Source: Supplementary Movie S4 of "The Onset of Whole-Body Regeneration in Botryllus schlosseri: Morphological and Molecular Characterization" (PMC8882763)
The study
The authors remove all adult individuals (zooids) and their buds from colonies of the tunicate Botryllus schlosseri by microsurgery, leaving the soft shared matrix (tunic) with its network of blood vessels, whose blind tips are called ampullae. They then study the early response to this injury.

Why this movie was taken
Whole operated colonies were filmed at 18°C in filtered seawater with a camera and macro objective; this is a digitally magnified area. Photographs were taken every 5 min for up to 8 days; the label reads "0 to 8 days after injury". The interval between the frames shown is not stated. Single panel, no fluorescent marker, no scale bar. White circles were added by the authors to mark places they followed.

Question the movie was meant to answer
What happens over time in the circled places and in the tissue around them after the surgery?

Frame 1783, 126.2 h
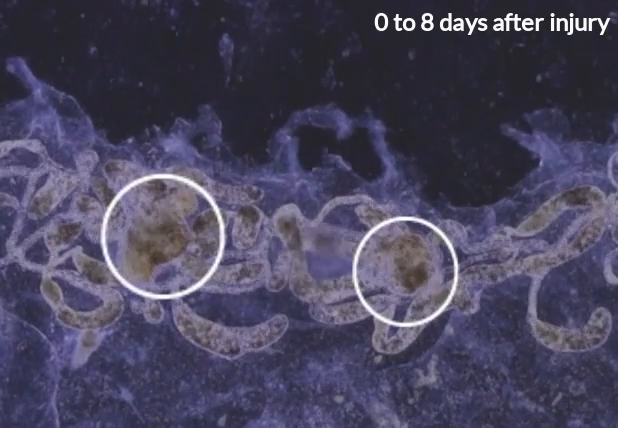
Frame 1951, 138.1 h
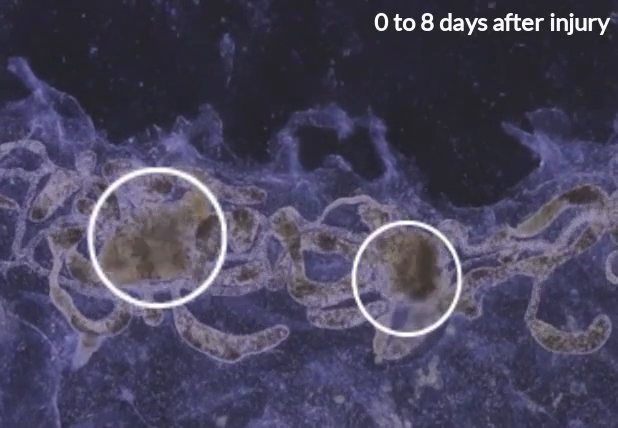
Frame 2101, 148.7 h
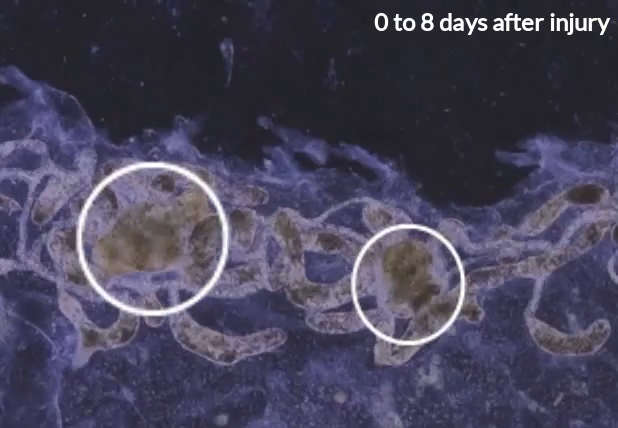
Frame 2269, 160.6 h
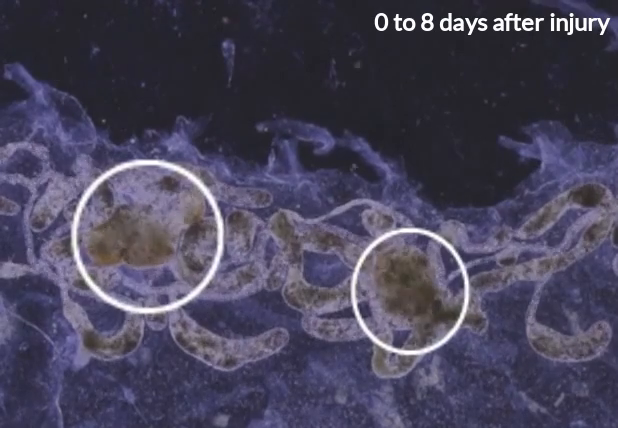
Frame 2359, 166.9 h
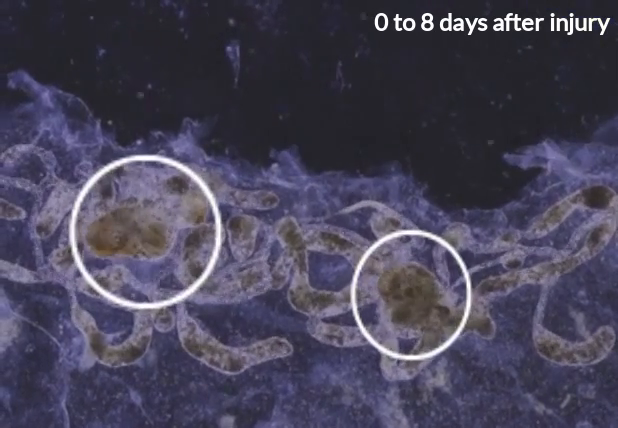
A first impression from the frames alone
The second body and its adjoining vessel darken in opposition, suggesting a pulsing open connection sampled too slowly. Seen: the dark extension at the deep edge is present in some photographs and absent in others from about 124 h, and according to the frame-by-frame notes the body's interior tends to pale when the extension is dark. Overlap alone does not predict this. Established: tunicate hearts reverse their beat direction and Botryllus vessels contract on their own. Inference: blood shuttles between body and vessel, driven by a new heart with reversals or by vascular contraction; sampling every few minutes would alias either rhythm.

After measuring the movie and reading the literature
Regrowing sea squirt body swaps darkness with vessel
In one of four regrowing sea squirt bodies examined, from about day five after surgery, the body turns pale in the same photographs in which the vessel beside it turns dark, and the reverse, possibly because pigmented blood moves between them faster than the camera could follow.

One of four regrowing bodies examined shows this effect, and its cause is untested: no flow, heartbeat or open junction is visible at this frame rate.

The reader's observation is correct for the second body. From about 124 h a dark neck lies between the body and a blind vessel tip, and between available frames (about 21 min) it switches between dark and pale. When it is dark, most of the body's interior is paler. The traces correlate at -0.68 over frames 1753-2716 and at -0.79 in 2050-2355, at zero lag only, with no loss after correction for sharpness, background brightness and displacement. The same regions are unrelated before the neck forms (r=0.02). Video2, a separate encoding showing the same body, gives -0.52 with preset regions against a shifted minimum of -0.27; an earlier search-based test there was not significant. This argues against an artefact of one file but adds no second case. Body 1, Video3 and Video5 show nothing comparable.

Summed over pixels, the vessel's change is roughly matched by the opposite change in the body, with a similar outline. Pigmented blood moving is the natural reading, but reflected light is no volume measure, and movement of the body's own pigmented tissue is a live rival: the centre of darkness moves slightly with the neck and the blind tip hardly responds.

The "open connection" is only partly supported. Other vessel patches covary with the neck. Removing six reference signals explains over half of both traces and lowers the correlation to -0.54. So part of the swing is shared with neighbouring vessels and part remains local. In Video2 the shared pixels lie mainly in the same band, with almost none elsewhere; a colony-wide flow reversal is not supported. One reference site reverses sign between windows. "Pulsing" is not shown either: the trace is uncorrelated between available frames and has no spectral peak. It is undersampled, as the reader suspected, but may not be periodic.

The source paper follows the circled fragments to vessels and zooids. I found nothing on flow or reciprocal darkening in the passages, figures and supplements opened. The nearest opened paper, PMC8675491, reports heartbeat at 5-7 days in leftover B. schlosseri buds and flow kept by ampullae without zooids. The timing fits a heart, but ampullar pumping fits as well. What remains new is a reciprocal signal in one body. Fast video of living colonies at days 4-8 would decide.

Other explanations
1. Vascular or ampullar contraction without a heart (about 35%). For: ampullae pump in zooid-free colonies; an ordinary vessel flickers as strongly as the neck (SD 6.0 against 5.8). Against: onset coincides with the body's own extension; not decisive.
2. Contraction or rocking of the body, moving its own pigmented tissue into the neck (about 20%). For: balanced summed change; centroid follows the neck (r=-0.60); the blind tip does not fill; little beyond the band responds. Against: shift only about half a pixel per SD, similar outline, pale change spread over the interior, other vessel patches covary.
3. Focus, exposure, drift or compression (about 5%). For: heavy compression with ghosted patches. Against: partial r unchanged, opposite signs in neighbouring areas, absent earlier, repeated in Video2.
4. Chance or region choice (<2%): permutation and shift nulls; Video2 regions placed by prior location.
5. Simple overlap of a vessel and the body (about 3%): does not predict opposite changes in non-overlapping areas.

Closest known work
PMC8675491 (opened by keyword): B. schlosseri after zooid removal. Same: leftover buds merge with the vasculature, heartbeat develops at 5-7 days, flow persists through pumping ampullae. Differs: no reciprocal body/vessel darkening in the passages read. Left as new: only that signal, in 1 of 4 bodies.
PMC8882763 (source, opened): same movie, no flow reported.
PMC5160921 (abstract opening only): tunicate heart is peristaltic and reverses, in solitary Corella.
PMC9720745 (opening only): vascular network in intact Botryllus; a lead, not a test.

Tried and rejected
- First regions: neck-body only -0.31, knob-body +0.17; regions then redrawn from the seed map.
- Spectrum: no rhythm (p=0.35).
- Three other bodies: none beyond null.
- Video2, body mean against any pixel: minimum r -0.48, null down to -0.55, not significant. With preset regions -0.52 against -0.27; the two differ in the search made.
- Matching Video2 to the main neck trace at offsets -20 to +20 frames: no match.
- Network correction: weakens neck-core from -0.79 to -0.54.
- Colony-wide swing in Video2: 58 of 134,938 active pixels (nulls 0), mostly in the same band; colony-wide reversal not supported.
- Reference sites: signs steady at one site, flipping or fading at two.
- A check (memory) and a check (syntax) failed; a check is the repaired run of 37.

